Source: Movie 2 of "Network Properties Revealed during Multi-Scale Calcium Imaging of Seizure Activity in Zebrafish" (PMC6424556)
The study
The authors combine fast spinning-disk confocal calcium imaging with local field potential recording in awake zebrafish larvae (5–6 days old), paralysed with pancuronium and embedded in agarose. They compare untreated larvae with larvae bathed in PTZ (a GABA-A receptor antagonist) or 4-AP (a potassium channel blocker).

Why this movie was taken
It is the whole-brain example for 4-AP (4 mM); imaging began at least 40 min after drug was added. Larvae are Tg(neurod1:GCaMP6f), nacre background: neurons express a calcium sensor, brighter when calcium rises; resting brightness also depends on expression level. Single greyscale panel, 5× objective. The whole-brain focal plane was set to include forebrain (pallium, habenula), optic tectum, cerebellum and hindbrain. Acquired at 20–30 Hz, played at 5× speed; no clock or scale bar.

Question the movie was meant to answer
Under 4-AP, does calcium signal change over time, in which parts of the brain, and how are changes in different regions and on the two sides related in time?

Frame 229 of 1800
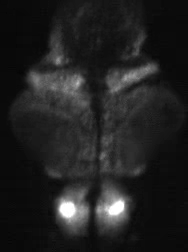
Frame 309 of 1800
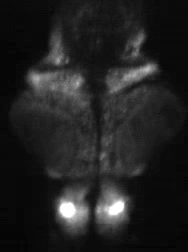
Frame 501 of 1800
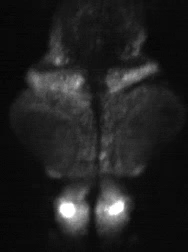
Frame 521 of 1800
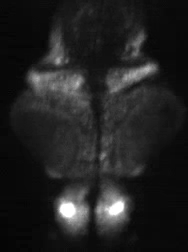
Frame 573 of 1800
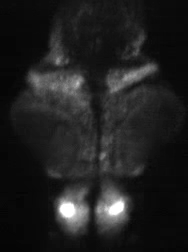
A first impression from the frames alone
The long pauses may be failed recruitment by a rhythm that keeps running. Each of the three long waits between full bursts (113 to 302, 910 to 1070, 1244 to 1429) contains one weak hindbrain event (near 191, 1013, 1330). The 106-frame gap from 1138 to 1244 contains another (1204). Using the onsets in the notes, gaps between full bursts run from 52 to 189 frames, with a coefficient of variation of about 0.46. With the four weak events included, gaps run from 40 to 111 frames, mean about 74, and the coefficient of variation falls to about 0.24. Inference: a hindbrain generator may keep cycling under 4-AP while only its spread to the other column and to the cerebellum sometimes fails, so the circuit would not really pause. If each movie frame is one acquired frame at 20-30 Hz, the cycle is about 2.5-3.7 s. Caveat: adding any event inside a long gap shortens it, and the weak events were found by looking in quiet periods. The last two gaps (96 and 98 frames) have no reported weak event.

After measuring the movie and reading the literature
Weak hindbrain bursts hide inside the long pauses
In one zebrafish larva on 4-AP, each of the three longest gaps between big hindbrain–cerebellum calcium bursts, and one shorter gap, contains a single small burst that shows on both sides of the hindbrain but raises the outer cerebellum unusually little; whether a steady clock runs underneath cannot be told from four such events in one movie.

The test that would settle a hidden clock, a long record with ventral root or field potentials, cannot be run here. What follows rests on four weak events in one fish.

4-AP makes the larval hindbrain and cerebellum burst together. The reader proposed that long pauses are cycles that failed to spread. The events are real: a fixed-threshold detector on every available frame found 19 full bursts and four small ones, near 194, 1012, 1205 and 1333. They fill the three longest gaps and one of 106 frames. An opening gap of about 115 frames, after a burst cut by the film start, has none: 4 of the 5 longest gaps. Injected events of 8% would mostly have been found at every phase, so a crowd of such events elsewhere is excluded; events as faint as 1012 are not. Motion and compression do not explain them.

Adding them lowers the interval CV from 0.48 to 0.24, or 0.46 to 0.26 with the opening burst. But any event placed in a long gap lowers it. Random placement in the same gaps does as well with p = 0.006, rising to 0.10 once events must be 40 frames apart. That spacing comes from the same data, and placement over the whole record leaves more order unexplained. The clock gains nothing elsewhere: gaps are 1.6-2.8 normal cycles rather than two, neighbouring intervals tend to be more scattered (p = 0.055), and serial correlation is 0.01. Drift of the period could hide a clock, so it is unproven rather than refuted.

The spread claim divides. Failure to reach the other column is wrong in 4 of 4, though 3 of 4 are left-weighted. Weakened spread to the outer cerebellar wings is right: 4 of 4 weak events have a lower wing/hindbrain ratio (0.21-0.35) than 19 of 19 full bursts (0.59-0.97), in every ROI position and both amplitude measures. The medial cerebellum is not reduced, so this is not a general cerebellar failure. The circuit cause is untested.

The other 4-AP movie, another field at higher magnification, shows no restored beat (CV at least 0.51). The control has no hindbrain rise above 3%. The paper plots variable transients in these regions (Fig 3C) without interval or failure analysis. Small bursts that do not recruit the larger network are known in mammalian breathing slices, and spatially limited events in other zebrafish epilepsy models. I rate this a modest new instance of a known kind.

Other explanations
1. A clock keeps running and only spread fails, the reader's view (about 20%). For: CV fall; one weak event in 3 of the 3 longest gaps; selective loss of wing recruitment. Against: gaps are 2.8, 2.4, 1.6, 2.8 times the median normal gap (67), not 2; opening gap of about 115 frames has none; intervals beside weak events tend to be more scattered (SD 23.6 vs 13.6, Levene p 0.055; mean 80 vs 71, not different); serial correlation 0.01. Not excluded: two ordinary cycles sum to 109-194, so 106-189 is near the edge, and the period drifts. Its 'fails to reach the other column' part is wrong in 4 of 4.

2. Mixed-mode or burst/burstlet dynamics (about 10%, overlapping 1). Fits qualitatively; whole-number gap ratios are not seen.

3. Size set by recovery time (about 5% as sole cause). Right-column amplitude vs time since last full burst rho 0.68, p 0.002; left 0.55, p 0.02; wings p 0.09-0.10; nearly the same on the right for time since any event (0.64). Weak events come at ordinary latencies (64-99), so short recovery does not explain them; all events together show no relation.

4. Simple size threshold for the wings (about 5%). Weak wing responses lie below the full-burst line, but the cut-off first burst, with hindbrain size (about 23%) like 1333 (22%), has a ratio of 0.62. That speaks against size alone, weakly, because its start is cut.

5. Motion, compression, bleaching (below 2%). Baseline movement at 1205-1247 makes the 1205 cerebellar value the least reliable.

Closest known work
Nearest in concept: PMC6964920 (opened, passages), preBötC burstlets at 15-65% of burst amplitude without motor output, read as the underlying rhythm. Same: small events that do not recruit the output. Differs: mouse slice, no 4-AP, no cerebellum.
Nearest in animal: PMC7140665 (opened, passages), PTZ and kcnj10a zebrafish with interictal-like events confined to small territories, often cerebellar, versus generalised ones. Differs: drug, and there the cerebellum carries the small events, whereas here its wings are under-recruited.
PMC6424556 (source, opened): transients plotted, no such analysis.
PMC9023056 and PMC4846382 (opened, passages): models of failed recruitment and of mixed large and small bursts.
PMC5529444 (opened, passages): 4-AP zebrafish, strong cerebellar activation, electrophysiology 'variable in terms of magnitude'; no weak-event timing.
PMC6477610 (search listing only): non-resetting deletions in a locomotor model.
Left as new: in one 4-AP larva, bilateral weak hindbrain events with disproportionately small wing responses, sitting in most long gaps.

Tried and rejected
Threshold sweep for other small events: only one 2.5% blip. First injection test was insensitive on falling phases, replaced by a decay-corrected one. Left-right lead: right ahead by up to 2 frames in most full bursts; hindbrain ahead of wings by 0-3 frames; both below the 3-frame sampling, not used. Amplitude vs next interval: none. 'Cerebellum fails' as a whole: rejected, the medial cerebellum is not reduced. 'Every one of the four longest gaps': dropped after counting the opening gap.

